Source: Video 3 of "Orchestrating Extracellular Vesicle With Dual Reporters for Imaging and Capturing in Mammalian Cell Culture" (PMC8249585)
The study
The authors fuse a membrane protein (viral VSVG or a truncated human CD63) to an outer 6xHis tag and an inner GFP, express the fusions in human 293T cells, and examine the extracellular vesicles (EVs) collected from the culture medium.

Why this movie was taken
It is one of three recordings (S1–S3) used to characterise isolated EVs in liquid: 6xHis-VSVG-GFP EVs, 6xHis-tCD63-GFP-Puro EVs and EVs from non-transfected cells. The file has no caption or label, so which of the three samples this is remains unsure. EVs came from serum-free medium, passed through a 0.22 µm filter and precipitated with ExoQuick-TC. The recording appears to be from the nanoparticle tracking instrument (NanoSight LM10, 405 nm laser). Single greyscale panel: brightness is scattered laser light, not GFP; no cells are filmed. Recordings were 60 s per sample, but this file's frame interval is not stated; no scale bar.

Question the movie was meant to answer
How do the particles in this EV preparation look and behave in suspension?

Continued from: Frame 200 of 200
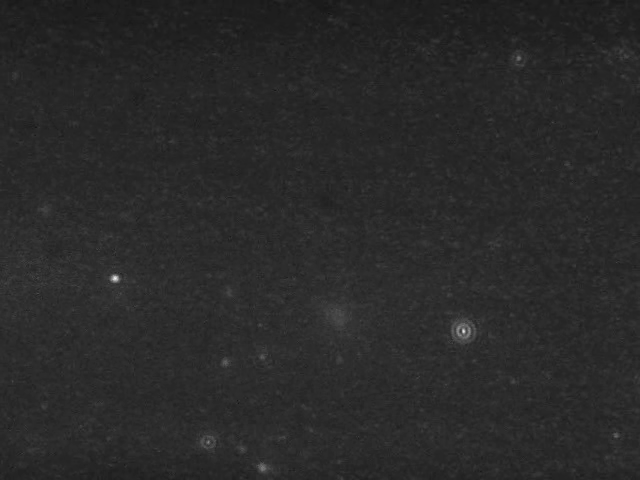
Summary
Extracellular vesicles are membrane sacs released by cells. Once isolated they have no motor, so fluid flow carries them and water molecules jostle them; smaller vesicles diffuse faster. The frame interval is unknown, so times are frame numbers.

Frame 1 shows a dilute suspension of a few separate scatterers. From frames 1–12, most particles shared one drift while stepping sideways independently, and several flickered by frame 26. One very bright particle entered at about frame 28 and crossed the whole field by about frame 152, dimming and recovering repeatedly from frame 54 on, roughly every 12 frames; rupture cannot explain that. Close pairs formed and separated: a flickering particle passed a ringed one (frames 26–53), and two particles that merged into one elongated spot at frame 177 were distinct again from 181. Two ringed particles faded to a trace and came back on their own paths (frames 53–59 and 175–181). A broad, out-of-focus glow flared three times at frames 126–141, and another surged at 196 and persisted to 200. The downstream half nearly emptied by frame 165 and refilled by 172, as flow and probably depth renewed the sample.

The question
Partly answered. The particles look like a sparse, mostly separate population with very uneven scattering: compact spots, ringed spots and occasional diffuse glows (frames 1, 101, 126, 200). This recording shows fewer bright spots per frame than the two companion recordings, and fewer than the 20–60 particles per field advised for vesicle tracking (PMC3760643). The particles behave as passive bodies, combining shared drift with individual diffusion (frames 1–12, 66, 199), and no fusion or lasting aggregation was confirmed (frames 53, 177–188). Brightness is a poor guide to size because single particles changed greatly along continuous paths (frames 54–146). The movie cannot by itself give diameters without spatial and time calibration, nor prove that particles are vesicles, nor show tag, GFP or which sample this is. The smallest vesicles may be invisible.

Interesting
First, much of the flicker probably belongs to the illumination, not the vesicles. Three particles passing the same level along the flow at different times each dimmed there and recovered just beyond it (frames 54–56, 75–81, 102–111), and flicker matched better by place than by time. Fixed strips of weaker laser light are the likeliest cause; changes of depth or large clumps may add to it. Mapping the light with uniform beads would test this.

Second, the most persistent ringed particles advanced only about half as fast as most compact ones (one at frames 3–125, another at frames 127–200), though across all particles rings did not predict speed. Slower fluid at some depths is moderately likely; large size alone would not explain slower drift. The companion recordings drift the same way, so the flow probably comes from the instrument or its loading rather than this sample. Sample drift should not occur in normal use and can come from a leak or an air bubble (PMC3760643). Recording beads at known depths, with flow stopped, would show how far drift biases sizing.

Third, scattering differs widely between particles. This could reflect vesicle size, clumps, co-precipitated protein (known for ExoQuick, PMC7457927), focal position or uneven light; tracking cannot tell a clump from a large vesicle (PMC3760643). Detergent should remove membrane vesicles but spare many protein aggregates, while fluorescence-mode tracking, His capture and the non-transfected control would show what fraction carries the fusion protein.

